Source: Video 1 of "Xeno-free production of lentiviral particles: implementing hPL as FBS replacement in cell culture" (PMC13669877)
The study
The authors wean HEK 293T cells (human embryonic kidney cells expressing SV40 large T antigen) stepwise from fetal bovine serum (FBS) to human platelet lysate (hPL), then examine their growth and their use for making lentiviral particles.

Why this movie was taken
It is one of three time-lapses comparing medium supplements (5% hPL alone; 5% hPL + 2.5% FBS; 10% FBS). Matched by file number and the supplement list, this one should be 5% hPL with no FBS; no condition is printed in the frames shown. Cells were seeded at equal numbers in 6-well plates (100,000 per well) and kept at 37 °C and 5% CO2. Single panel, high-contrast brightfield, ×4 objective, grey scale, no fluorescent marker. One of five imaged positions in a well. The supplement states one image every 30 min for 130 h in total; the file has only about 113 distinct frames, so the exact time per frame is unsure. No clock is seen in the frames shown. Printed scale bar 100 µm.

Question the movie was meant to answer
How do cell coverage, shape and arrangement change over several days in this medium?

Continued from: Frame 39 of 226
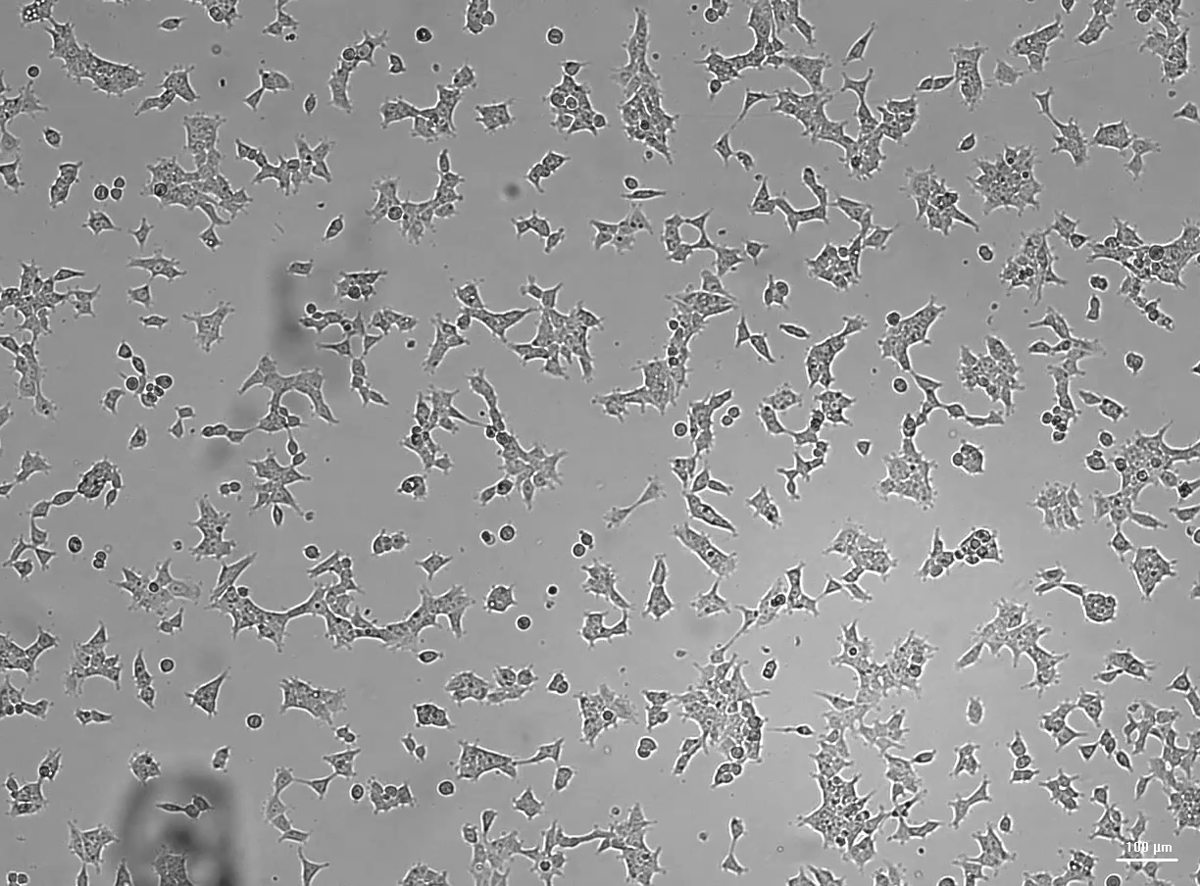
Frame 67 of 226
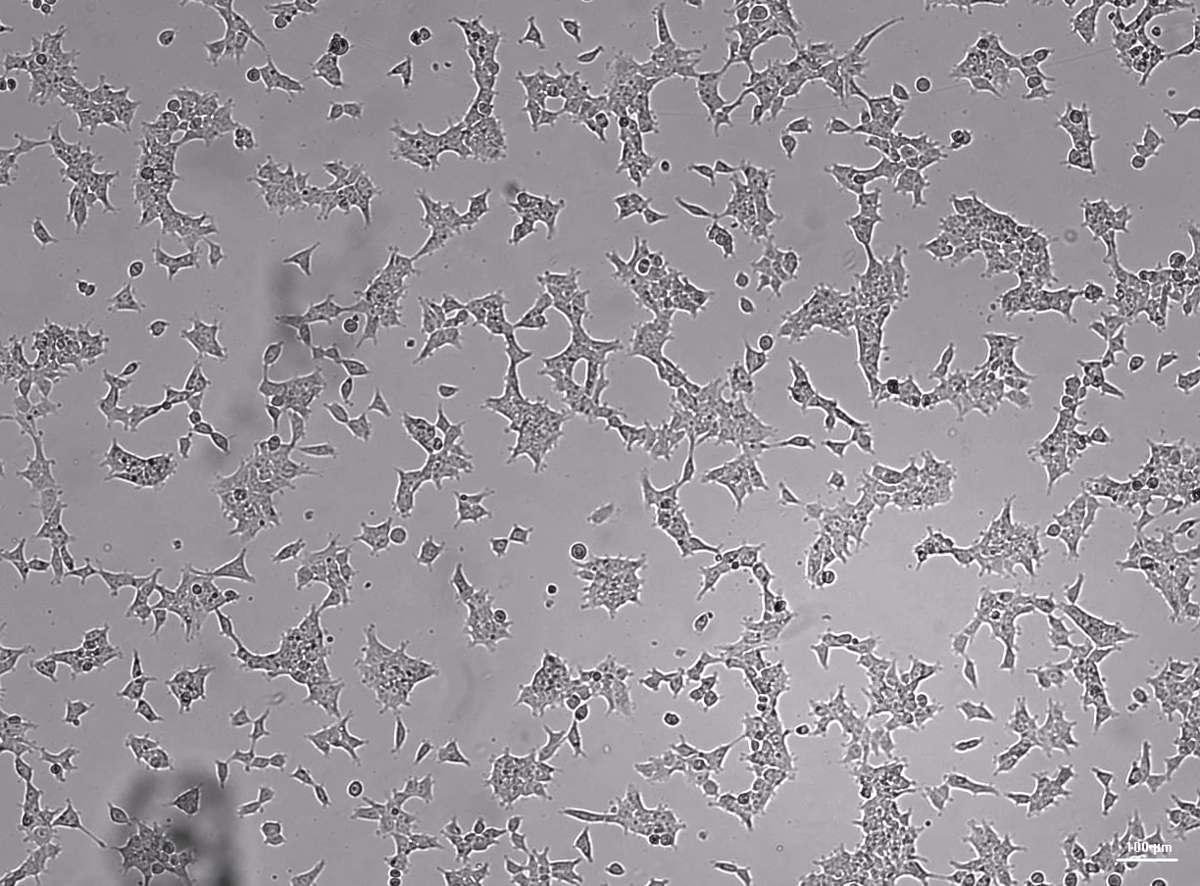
The HEK 293T islands are merging into a branching network as local growth and collisions add cells and tension reshapes their links. Below and right of centre, a compact mound flattens into an angular group and then, well before midway, fuses with the spiky sheet beside it; the two become one elongated oval sheet. That sheet enlarges and later meets another that has moved toward it; by the end they touch. Fusion therefore made this sheet grow first, with spreading and division probably adding to it.

The tight cluster beside it, rounded at the last note, reopens early into a broad angular sheet with pointed anchors. That recovery argues against lasting detachment and favours a reversible shift between cortical tension or cell-cell adhesion and substrate grip.

Lower down, one island bends around a bare patch, encloses it as a round hole, then loses the hole as it narrows into a column. Arched edges there probably reflect actomyosin tension between integrin-anchored points.

Coverage rises gradually, and islands hold more cells, fitting continued proliferation. Yet cells gather into islands, leaving broad bare spaces, so the culture remains well short of confluence.

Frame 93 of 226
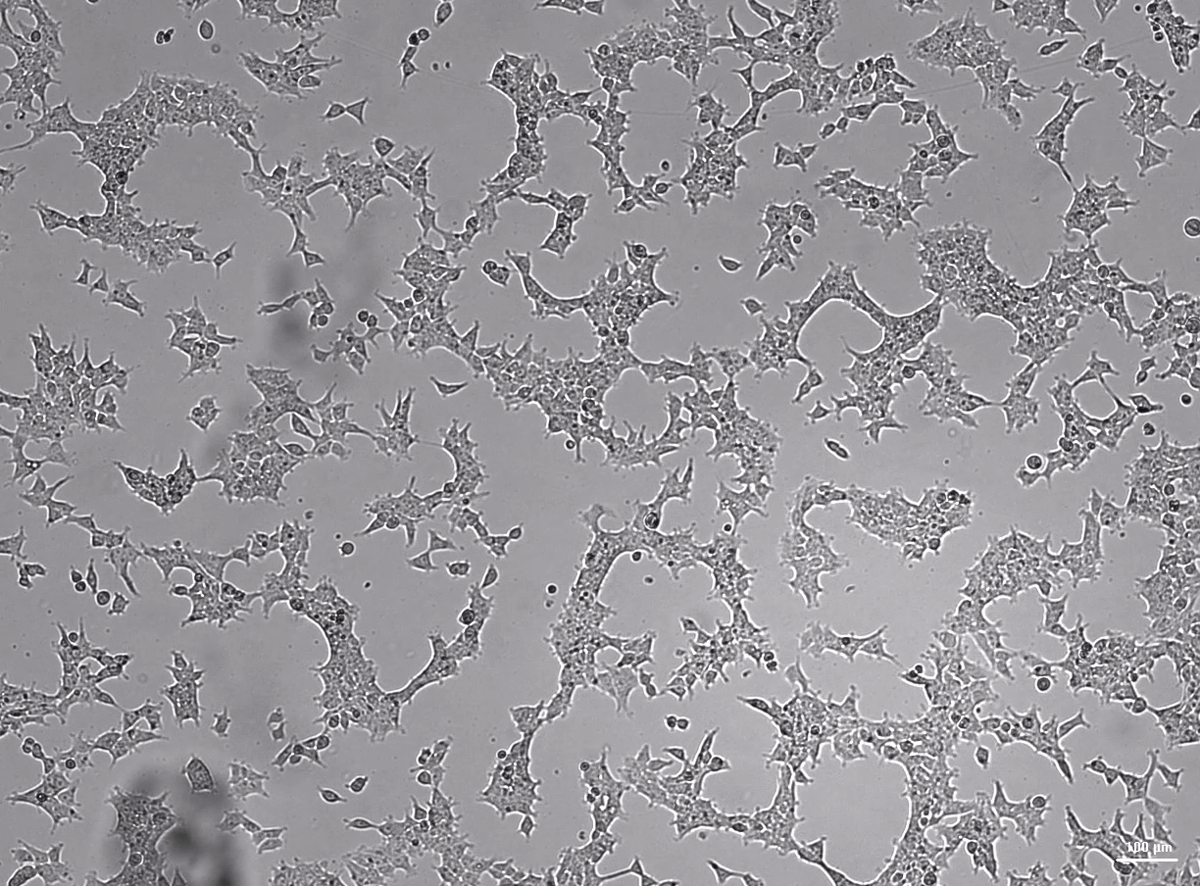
The HEK 293T islands are coarsening into a network of broader, multicellular strands, while cell links continue to break and reform. Right of centre, the thin bridge from an upper island to a long column below parts early in the interval, yet cells bridge the gap again soon afterwards. The column then splits lower down: its upper part stays with the upper island as a hanging strand, while its lower part merges with the sheet to its right. A link that fails can therefore be remade within a few images.

The arch beside them has a different origin. The oval sheet and the neighbour it had just touched stretch apart until only a narrow link joins them, and this link holds; the neighbour becomes the hanging left limb while the oval sheet first narrows and then fills out. Reshaping of two joined sheets, more than new material, makes this arch.

Cadherin adhesion probably favours contact between cells over contact with plastic, while actomyosin tension rounds the strand edges between integrin-anchored tips. This would explain why bare patches become larger, smoothly bounded gaps even as coverage rises modestly.

Beside the column, a free triangular cell rounds into a sphere and then becomes a doublet whose halves spread, good evidence of division. There are fewer isolated cells, and thicker islands suggest continued proliferation, but the culture remains clearly subconfluent.

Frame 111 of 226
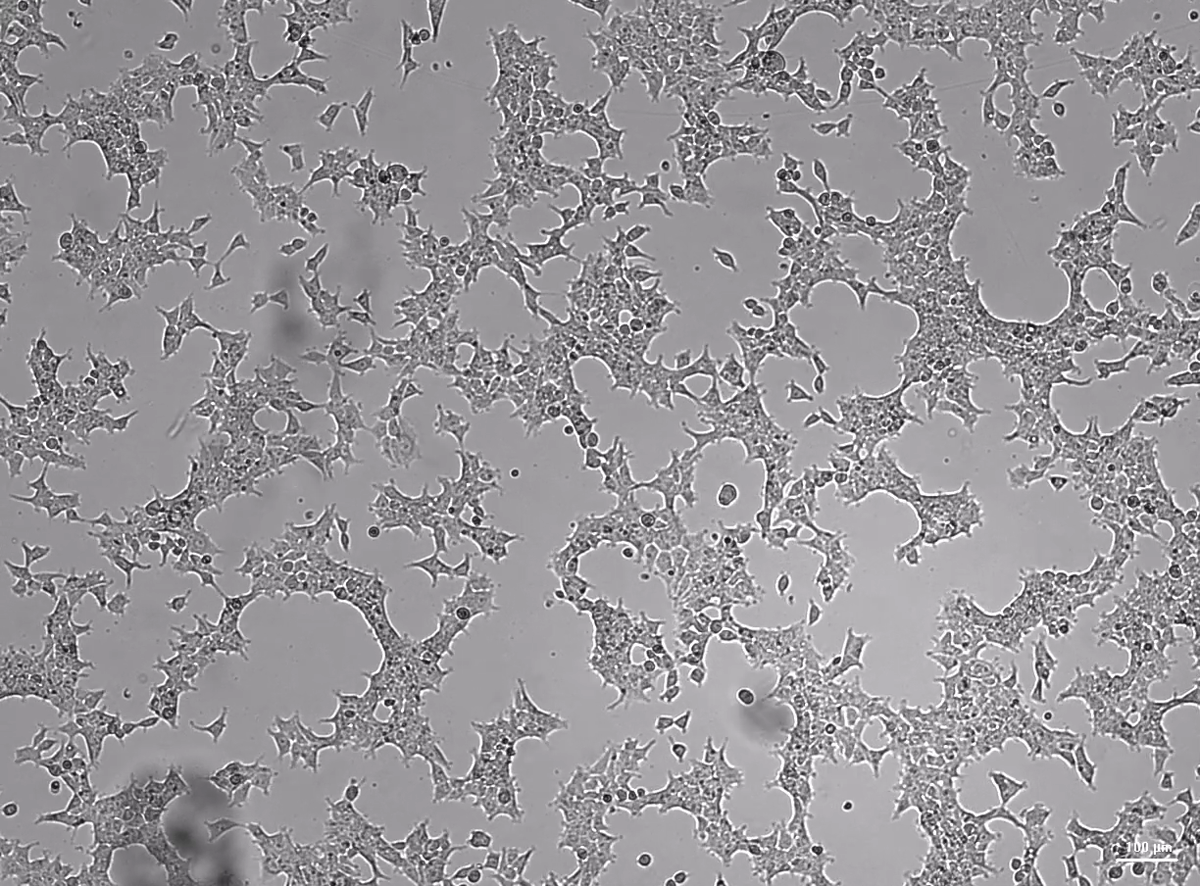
The HEK 293T islands are linking into a more continuous network, as adhesion fuses neighbours while tension thins and breaks exposed links. In the upper right, a chain joins the dense sheet beneath it, forming one broad vertical strand. The arch I described around the oval sheet does not last: its left limb loosens into smaller groups, while the oval sheet narrows, its lower edge curves inward, and by the end it joins an island extending down from above.

Below centre, a long column tapers to a narrow neck and then parts about midway through the interval, stranding its lower end as a spiky island while the rest is reorganised into broader clusters. Actomyosin contraction probably drew cells toward the larger mass until the few junctions in the neck failed.

Coverage rises modestly and strands thicken, consistent with continued proliferation, though migration through the field could contribute. Scattered round cells may be mitotic, but most outcomes are unclear. Large bare gaps persist, so cells still gather together more than they spread evenly.

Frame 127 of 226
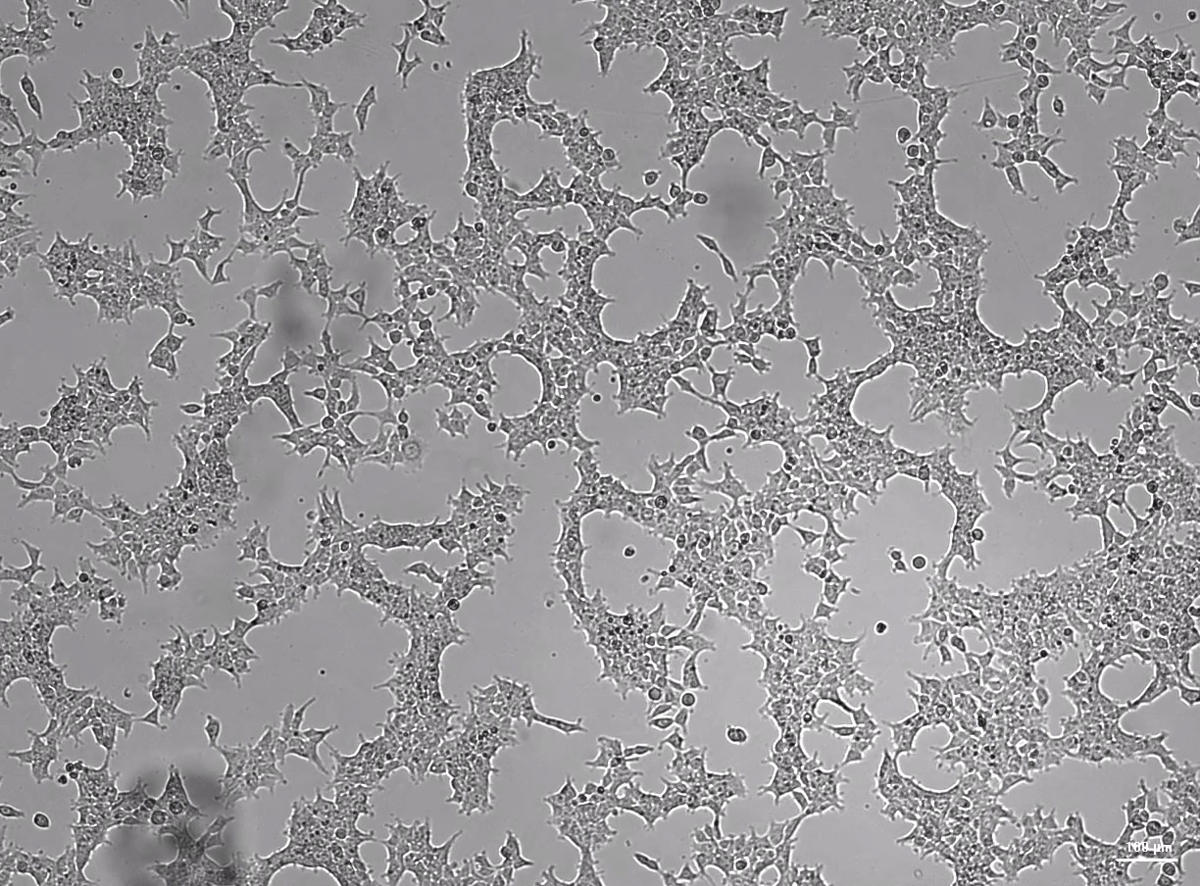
The HEK 293T strands are now consolidating into broad sheets in the lower right, the clearest gain in continuous coverage so far. An upper ledge of cells and the band beneath it steadily close the bare channel between them, becoming one densely packed sheet. Division, spreading and migration probably all contribute.

Tension keeps reshaping the edges. A peninsula above this sheet lengthens and narrows into a hook, then touches the sheet only at the end. Its trailing tail is gone by then, and small round cells lie near the tip; these could be tail cells that lost their grip or entered mitosis. Lower down, cells enclose a bare patch as a smooth ring, which later opens on one side, probably where a thin link gave way.

Elsewhere gathering still wins: the dense central cluster thins into strands around a widening gap, while left of centre a loose group tightens into a bar and joins the arch below. The culture is denser but not confluent.

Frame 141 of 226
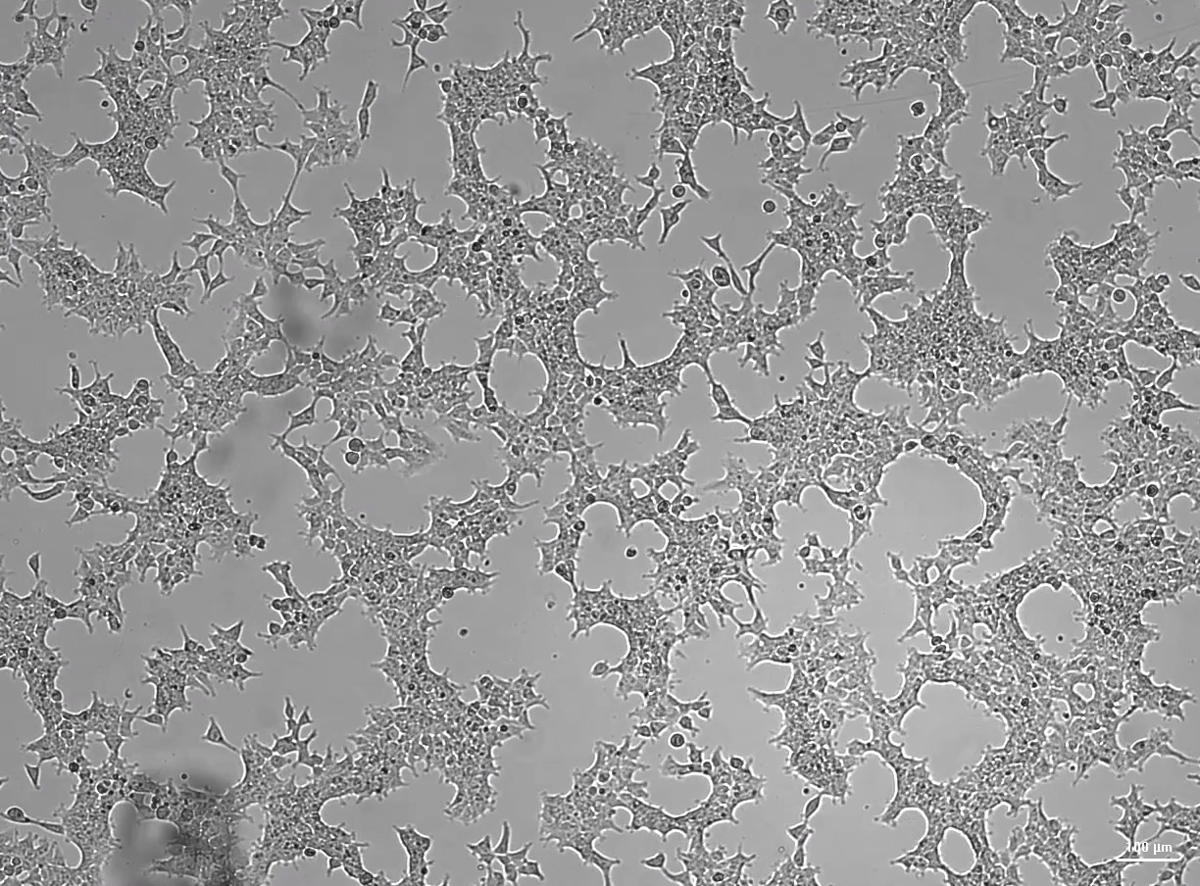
The HEK 293T population is still gaining cover, but its dense sheets are not mechanically stable: they fill some gaps while tearing open others. In the lower right, cells advance across the bay beside the hooked peninsula, reducing it to a narrow slit, and the sheet's edge bridges to the neighbouring column, closing the foot of the channel between them. Late in the interval, though, a new round hole opens inside the sheet I described as consolidating, and widens while its rim smooths. Below it, the ring that had opened on one side becomes enclosed again around a larger gap. Cells probably retreat from a weak spot as actomyosin tension and cell-cell adhesion outcompete grip on the plastic; local detachment could also start a hole.

In the central ring, one dark round cell stays in place without spreading or dividing, suggesting poor viability. Left of centre, the looped arch fills into a thicker mass. Growth probably continues, but the culture remains a perforated network.

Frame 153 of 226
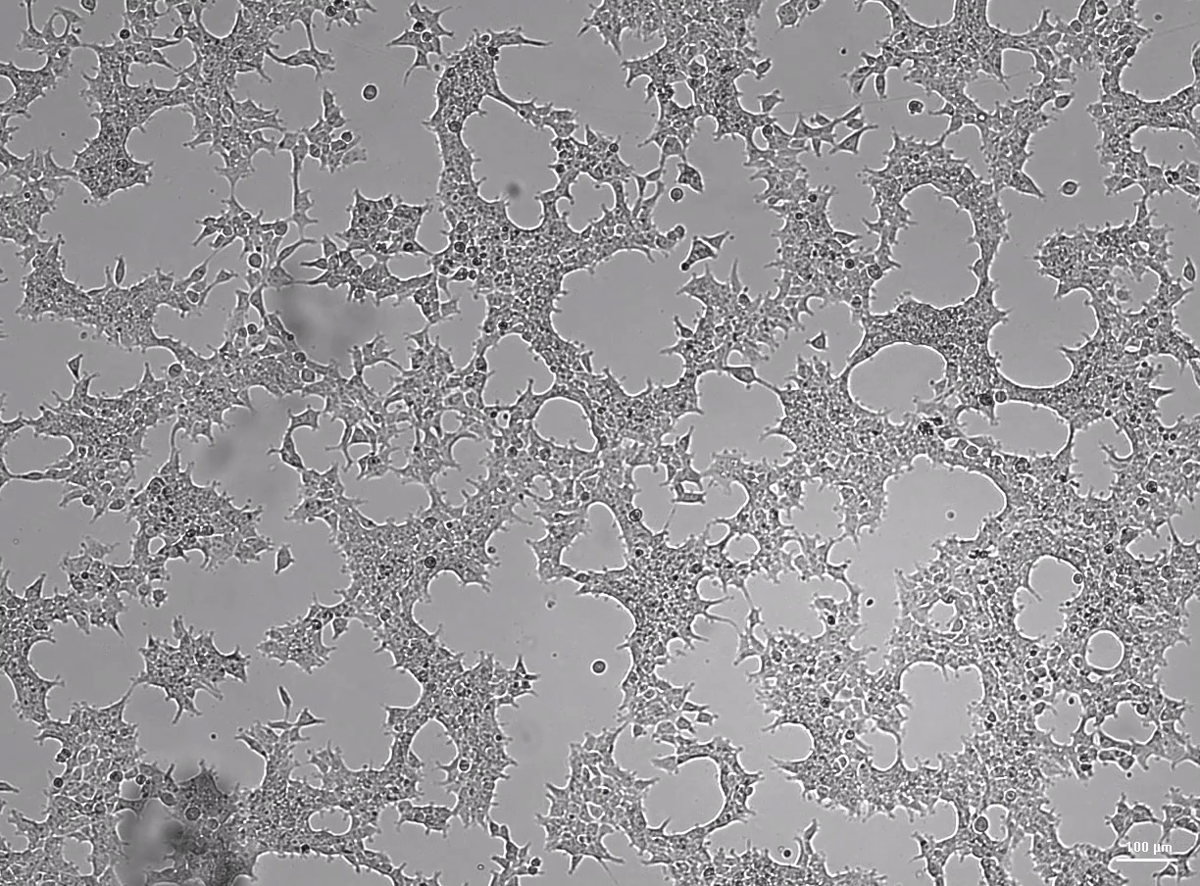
The HEK 293T culture is filling in at the lower right while its thinner regions stretch into taut strands, so growth and tension are shaping it together. The slit beside the hooked peninsula narrows, then zips shut, and the peninsula becomes part of the sheet behind it. In the ring below, cells advance inward and shrink the central gap, which shows that protrusion and crowding can outcompete retraction there. A small smooth-rimmed hole nevertheless opens beside the hole noted earlier.

Above this sheet, the broad dense cluster contracts into a compact band with thin, arched connections. The bays beside and beneath it become rounder and smoother-edged, mostly from midway onward. Actomyosin tension carried through cadherin junctions probably pulls these cells together between a few anchored points; the band's dense, dark texture fits crowding or piling up more than new spreading.

Overall coverage rises only modestly. Proliferation probably continues, but contraction packs much of the added cell mass into strands, leaving the monolayer perforated.

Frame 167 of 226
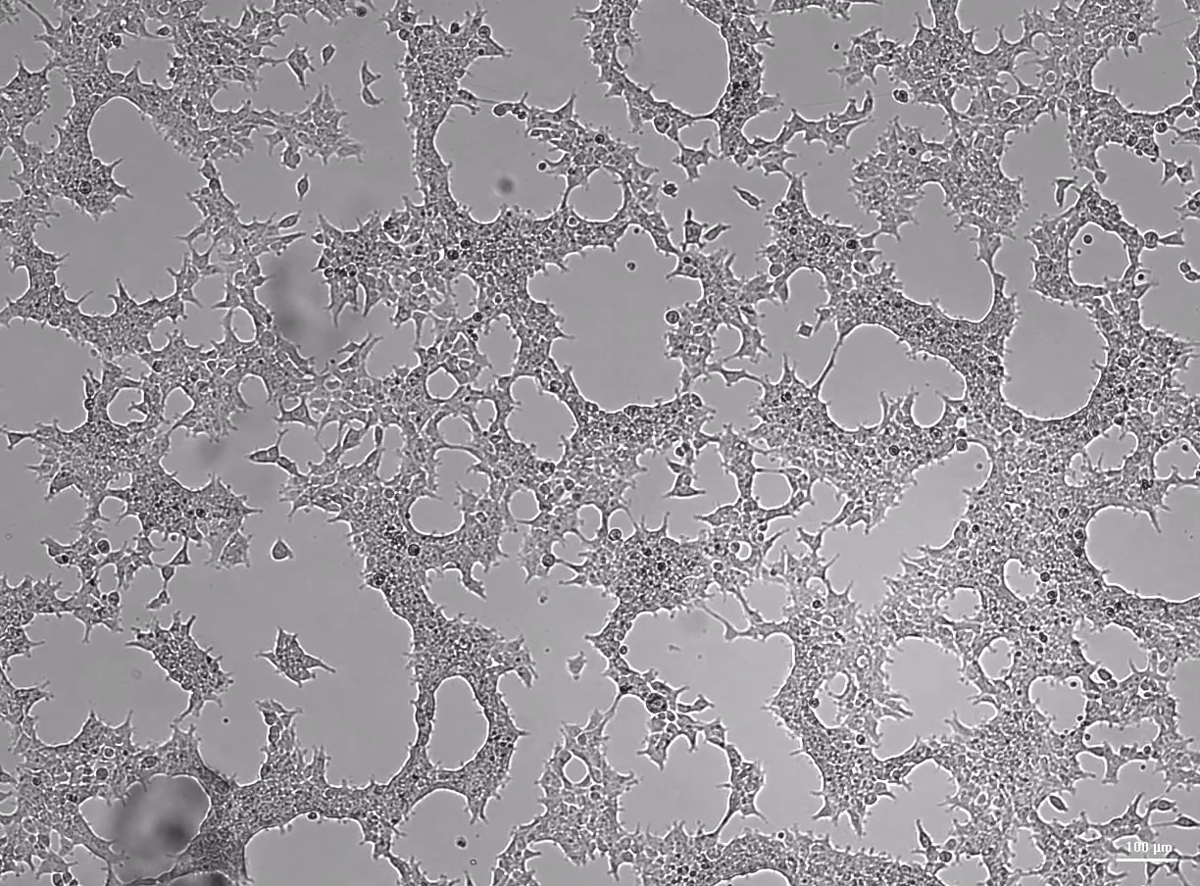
The HEK 293T network is turning over its holes: cells close some gaps by crawling inward while the sheet tears elsewhere, so coverage barely changes. In the lower-right sheet, cells steadily shrink the first hole noted there to a small slit, and the elongated gap beneath the dense band fills in. The smaller neighbouring hole first widens with a smooth rim, then late on its edge becomes irregular as cells advance again. A hole therefore seems able to switch from retraction to refilling, probably when protrusion and new integrin contacts outweigh tension along its rim.

New tears open meanwhile. Near the right edge, a small notch expands quickly around the middle of the interval into a broad, smooth bay, and in the upper centre a hole inside a dense sheet enlarges until only curved strands remain around it. Probably crowded cells contract toward firmer anchors as weak adhesions fail; cell loss could contribute. Division probably continues, but contraction offsets much of its contribution to cover.

